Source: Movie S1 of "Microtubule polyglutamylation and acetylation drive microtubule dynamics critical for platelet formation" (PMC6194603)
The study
Platelets come from megakaryocytes, which extend long thin cytoplasmic branches called proplatelets. Because megakaryocytes are hard to work with, the authors use Chinese hamster ovary (CHO) cells that express the platelet fibrinogen receptor, integrin αIIbβ3, either wild-type or with a partially activating mutation (D723H). They use these cells to study microtubules and tubulin modifications.

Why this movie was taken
It is part of the basic description of the cell model. It films CHO cells expressing wild-type αIIbβ3 (labelled "WT Cells") on fibrinogen; a companion movie films the D723H cells. Per the methods, cells were serum starved for 2 h, then seeded on fibrinogen-coated glass. Imaging is modulation contrast (transmitted light, grey): there is no fluorescent marker, and the relief shows cell outline and surface. Single panel, one frame every 6 min; the printed clock (h:min:s) runs from 00:00:00 to 07:54:00. Scale bar 25 µm.

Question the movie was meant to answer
How do the shape and outline of cells with the wild-type integrin change over time on fibrinogen?

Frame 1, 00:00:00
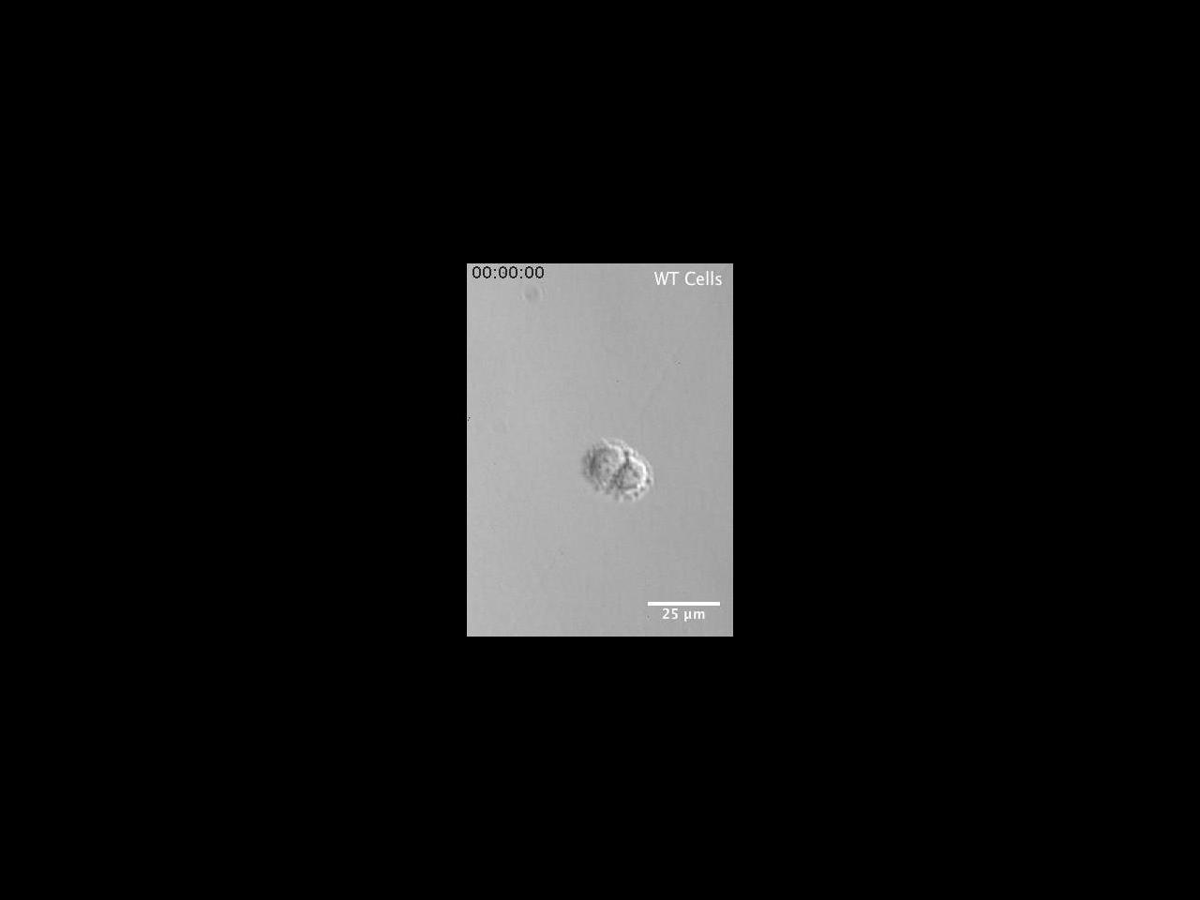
CHO cells normally lack αIIbβ3, so these cells borrow the platelet's fibrinogen receptor. The wild-type integrin rests mostly in a low-affinity state, yet work in platelets and CHO cells shows that it can still bind fibrinogen immobilised on a surface. Bound integrins cluster and connect through talin and other adaptors to actin. Actin polymerisation then pushes the membrane outward, adhesions hold it, and myosin pulls back. Microtubules grow into the spreading cytoplasm and can support long extensions, as they do in proplatelets. The movie asks what outline this balance produces with the normal receptor, as the baseline for the partially active D723H mutant. Starvation before seeding should lower serum-driven signalling, leaving contact with fibrinogen as a main cue.

At time zero the cells are still compact and probably just beginning to spread. Two thick, rounded bodies, each roughly 12 µm wide, press together along a deep cleft, and the pair spans only about 25 µm. They could be two cells that settled together or daughters of a recent division; one frame cannot decide. A narrow, knobbly rim surrounds both, consistent with small blebs or ruffles testing the substrate. Neither cell has a broad lamella, a clear front or a long branch. Integrins and microtubules are unlabelled, so their roles here are inferred.

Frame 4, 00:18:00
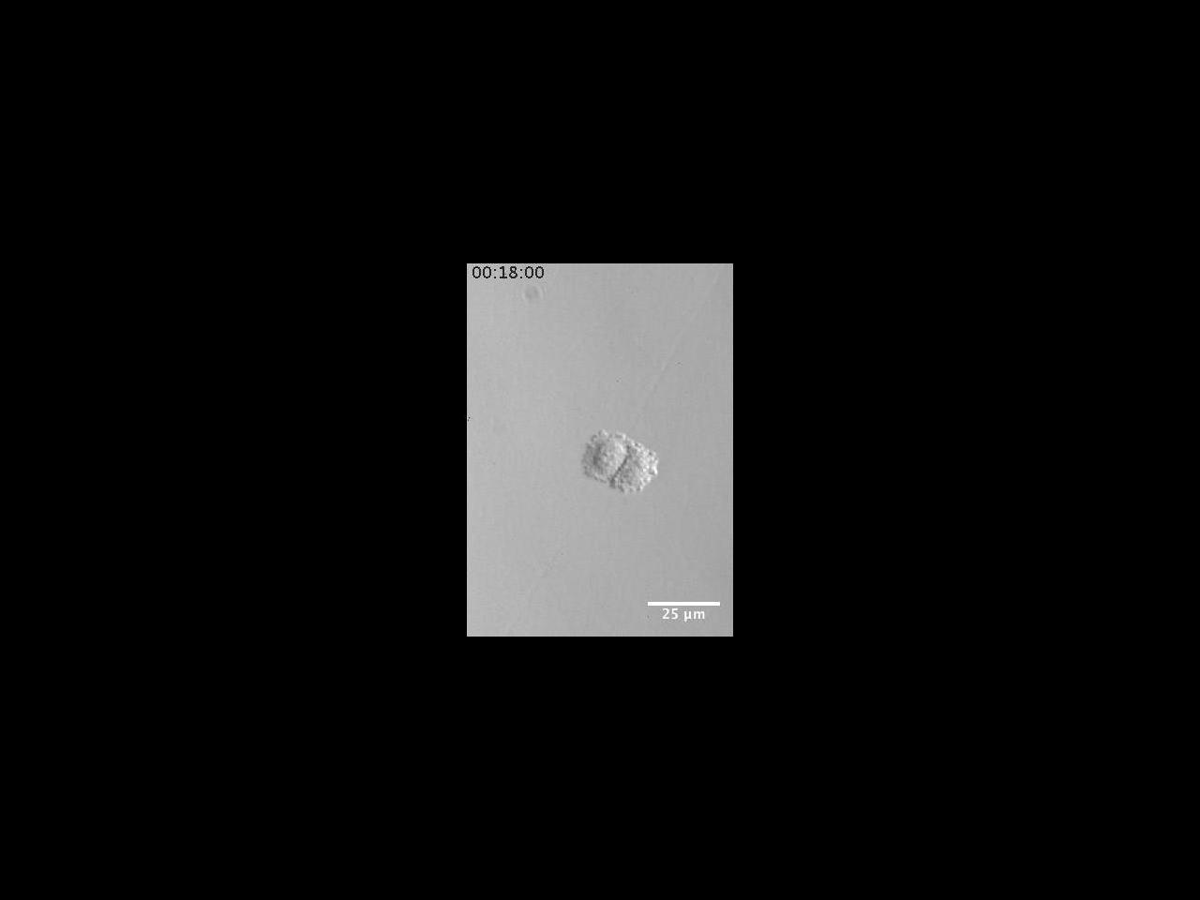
Both cells are blebbing or ruffling over much of their surface while their spreading barely advances. Knobs about 1–2 µm across now stud the margins and tops of the cells, and their arrangement differs at each time point. In other freshly attached cells, blebs form when myosin-driven pressure pushes membrane off the cortex, then actin reassembles beneath it and pulls it back within a minute or two. At 6 min per frame, single knobs cannot be followed, so short folds or ruffles of spare membrane remain possible.

The pair has widened only to about 27 µm, so cortical tension probably still resists the gain in adhesion. The second cell has lost its sharp dome and looks lower and broader, while its neighbour keeps a raised centre inside a thin, knobbly rim. The cleft has straightened, suggesting that the cells now press flat against each other. Their similar blebbing fits recent daughters, but recent seeding explains it equally well. Neither cell has polarised or extended a branch.

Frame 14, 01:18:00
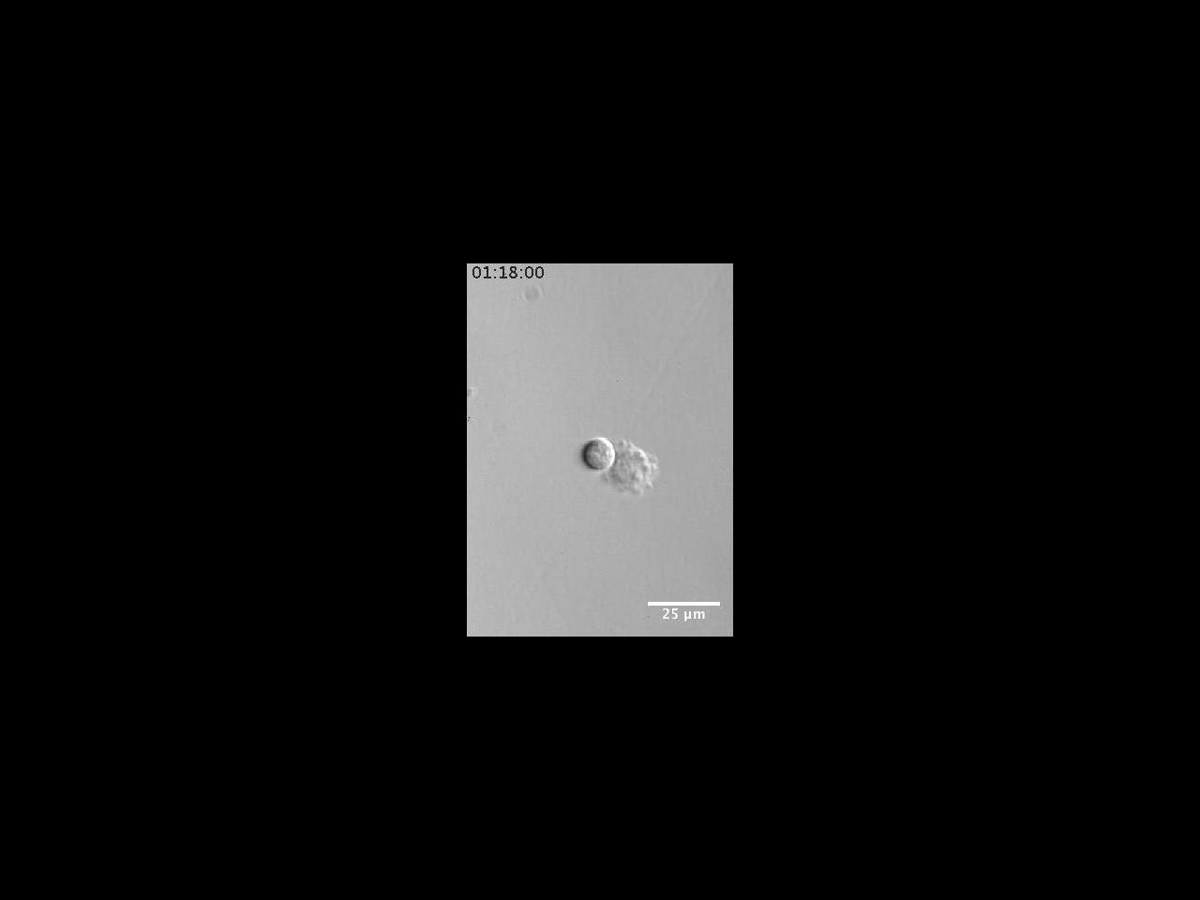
The two cells now part ways: one gives up its spread shape and rounds into a smooth ball, while the other stays flattened on fibrinogen. Until 00:48 both were still gaining ground slowly, with the pair reaching about 30 µm. Within the next 6 min the first cell pulled in its whole knobbly rim, leaving a smooth-edged oval by 00:54, and it then tightened to a sphere about 11–12 µm across. Such quick, even rounding implies that adhesions were released or pulled free while cortical actomyosin tension stayed high, and the smooth surface suggests that the cortex now holds the membrane without blebs.

Mitotic rounding, failed adhesion and early death all fit. No chromosomes or furrow are resolved, and mitosis would make recent sisterhood unlikely.

The neighbour looks lower, with fine knobs giving way to coarser folds and a thin, wispy outer margin, probably ruffling lamella. Its outer edge has barely advanced, so it is flattening without polarising.

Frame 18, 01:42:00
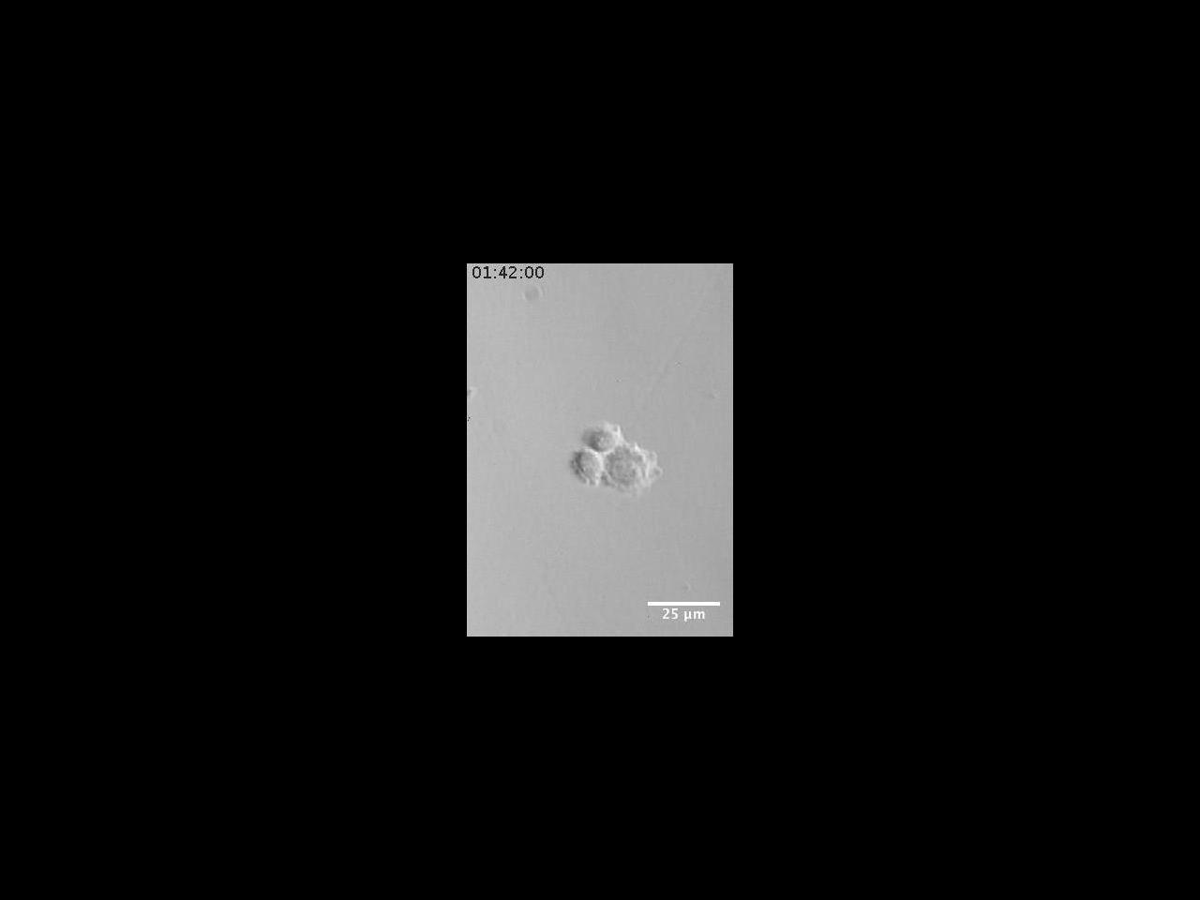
The rounded cell was in mitosis, and it has now divided into two daughters that are settling back onto fibrinogen. Cleavage was fast: a single sphere at 01:18 became two equal, smooth balls by 01:24, each about 9 µm across, as expected if an 11 µm sphere halves its volume. An actomyosin ring, positioned by spindle microtubules, must have pinched it between frames. Abscission usually comes later, so a thin bridge may still join them unseen.

This rules out failed adhesion or death as the cause of the rounding, and makes it unlikely that the original pair were recent sisters.

By 01:30 the daughters have widened slightly, by 01:36 knobs crowd their margins, and now both have lower relief and thin, irregular rims. Cortical tension is probably relaxing as mitotic kinase activity falls, letting integrin adhesions and protrusion rebuild. Their blebby re-spreading repeats the start of the movie. The older neighbour keeps remodelling its outer edge, with little net gain and no polarity.

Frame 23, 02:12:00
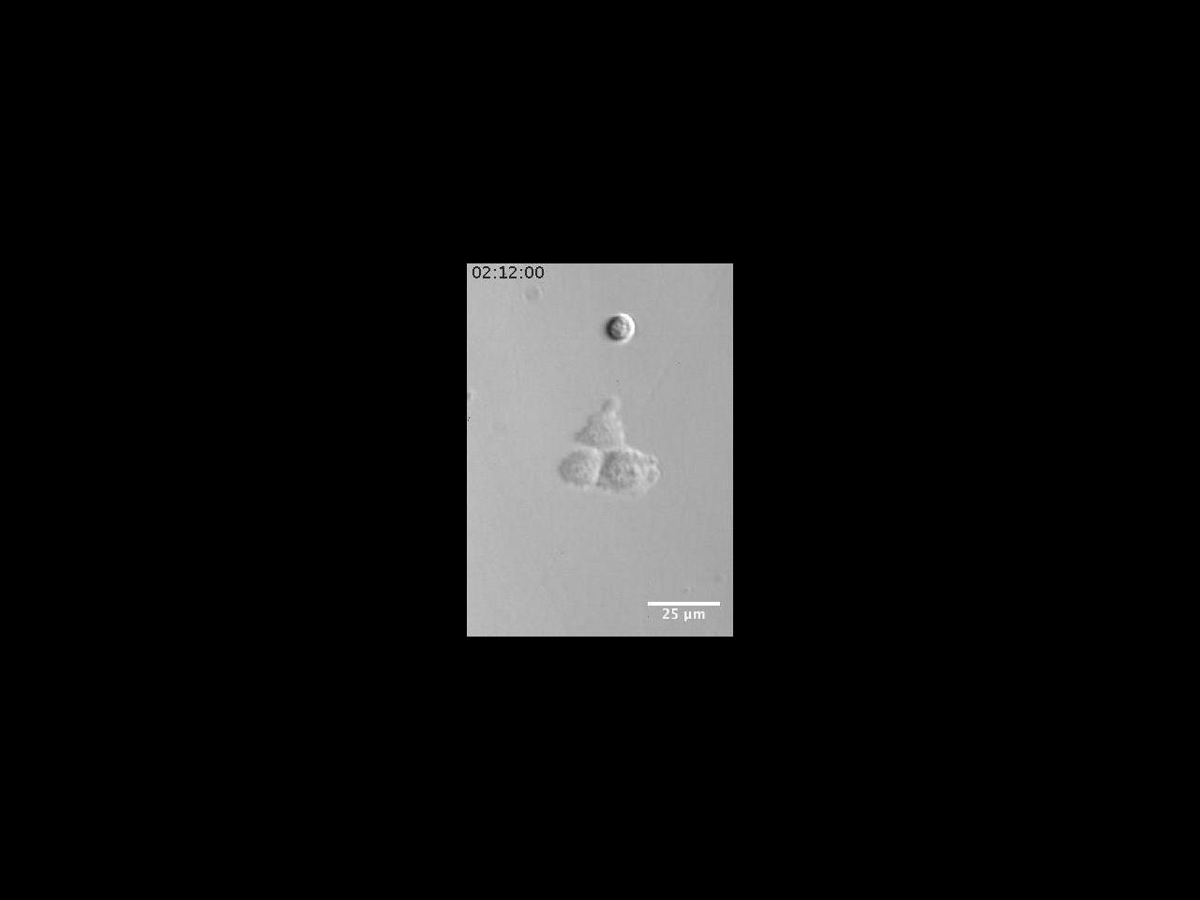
Both daughters flatten on fibrinogen, and the upper one becomes the first cell here to polarise. By 02:00 its bleb-rich margin has given way to a broad, low dome, as expected if interphase adhesions and actin protrusion are returning. A small spike at 01:54 did not last, but from 02:06 a blunt protrusion grows away from the neighbours, advancing roughly 4–5 µm in the last 6 min and ending in a rounded lobe. The cell is now a triangle about 17 µm tall. Growth from the free edge fits contact with neighbours suppressing protrusion, though chance would look the same. Actin or pressure probably drives the tip; microtubules may follow, but this short lobe is not yet a proplatelet-like branch.

Its sister stayed knobbly until 02:00, then spread more evenly to about 15 µm wide, with a straight border against the older cell, which remains folded and unpolarised. A separate 10 µm round cell appears at 02:12; it was absent 6 min before, so it came from the medium, and nothing yet shows that it is attached.

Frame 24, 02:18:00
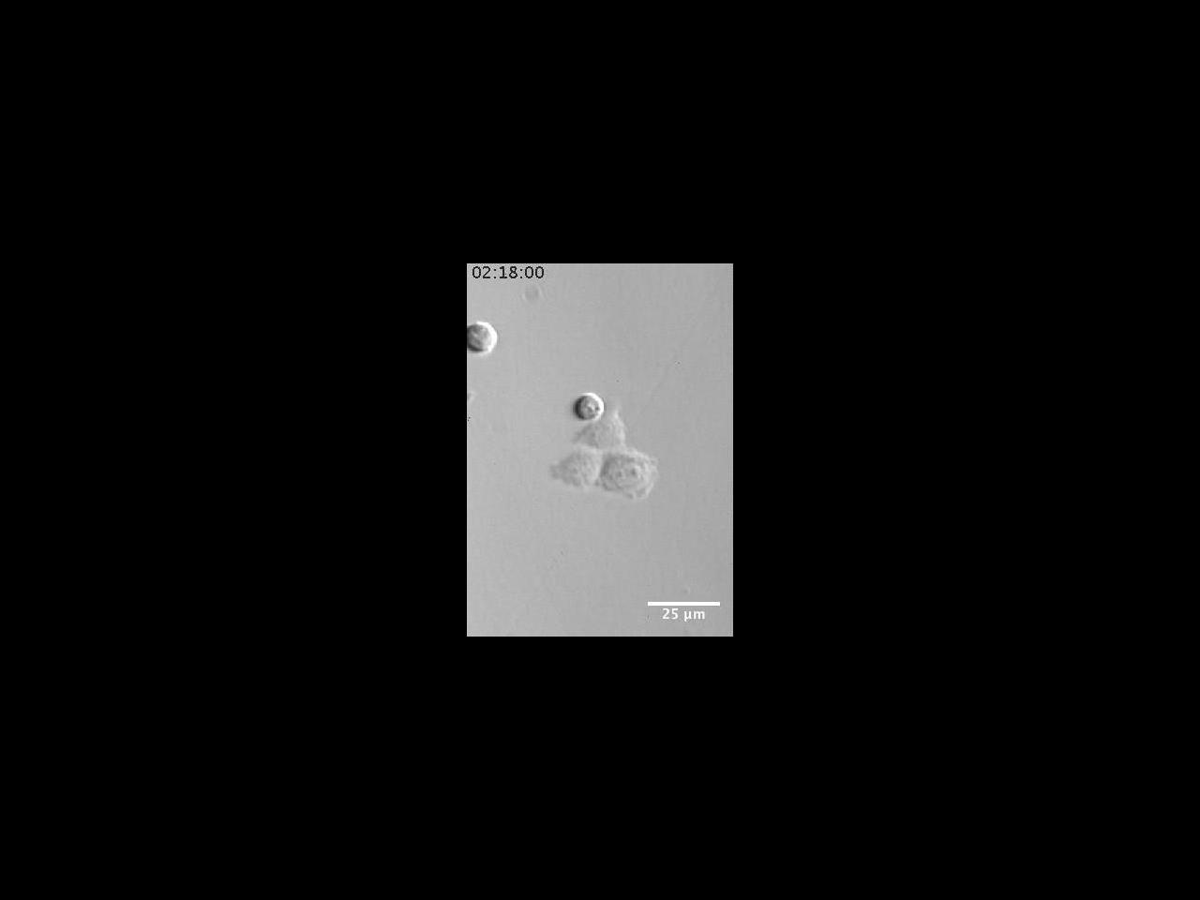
The upper daughter's rounded lobe shrinks to a thin, faint point about 2–3 µm shorter, as expected if a pressure- or actin-driven bulge deflates and the cortex reels part of it in. The point still marks the same free end, so the cell keeps a direction, but how firmly integrins anchor it is open.

Its sister now pushes from its own free edge, gaining about 3 µm and tapering to a knobbly point, so protrusion away from neighbours recurs. The older cell swaps its coarse marginal knobs for folds that ring its centre and a rim edging slightly outward below, consistent with ruffles moving inward, though 6 min steps cannot track them.

Two smooth round cells are present, one now beside the upper daughter. If that is the earlier arrival, it travelled about 30 µm in 6 min, far too fast for CHO crawling, so it was probably drifting. Neither has visibly spread.

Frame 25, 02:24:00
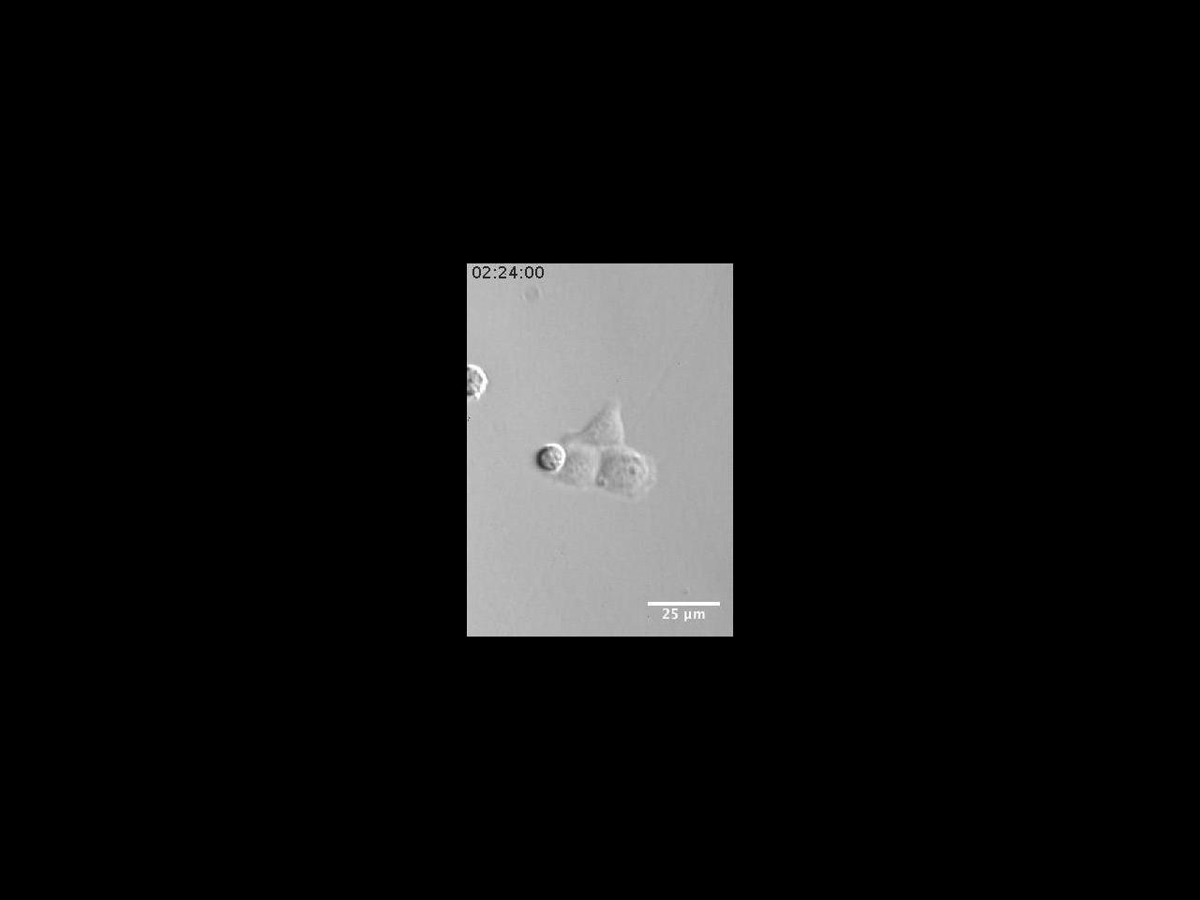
All three attached cells quiet their margins, so adhesion and a calmer cortex now seem to prevail over blebbing at their edges. Knobs have largely gone from both daughters. The older cell's free margin is smoother and wispy, probably ruffling, although its centre stays as uneven as before, so only its edge has calmed.

The upper daughter shows the shift best. Its thin tip has held and regained perhaps 2 µm, and a second point has reached about 4 µm along its sister's border. The edge between them is smooth and concave, as expected when anchored corners resist inward cortical or actin-bundle tension. This fits a tip with at least some hold on fibrinogen. The cell is becoming angular, without a single stable front.

The round cell now covers the sister's tip, hiding its fate. If the two round cells are the same ones, they moved roughly 22 and 15 µm in similar directions, which supports drift. The one at the edge now looks knobbly, perhaps blebbing.

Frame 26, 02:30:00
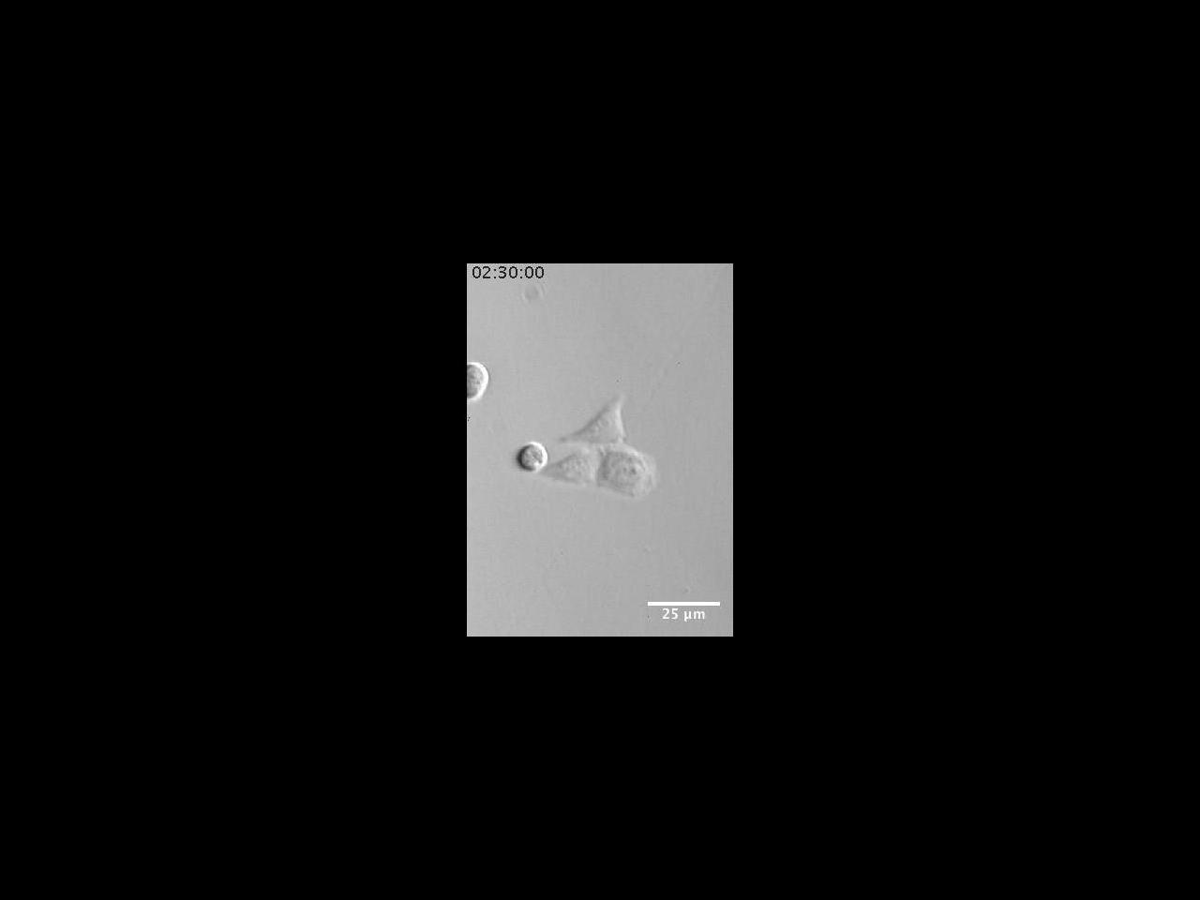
Both daughters now reshape into tapering, angular cells, which suggests that a few anchored points bear tension while the edges between them draw in. The upper daughter's tip has gained about 1–2 µm and its second point has held, while the edge between them stays smooth and concave. A sharper corner has also formed against the older cell. The sister, uncovered as the round cell moves off, narrows to a point at its free end. Its upper margin now slopes away from the upper daughter, opening a notch between them, so local retraction probably sharpens it as much as protrusion does. These are still short tapers, not proplatelet-like branches.

The older cell's free margin is at its smoothest so far, while its centre remains uneven, so it is still calming at the edge without polarising.

The small round cell shifted about 7 µm, consistent with loose attachment. The cell at the edge lost its knobs and became smoothly oval in place. If it is the same cell, reversible blebbing fits better than continued drift, but much of it is hidden.

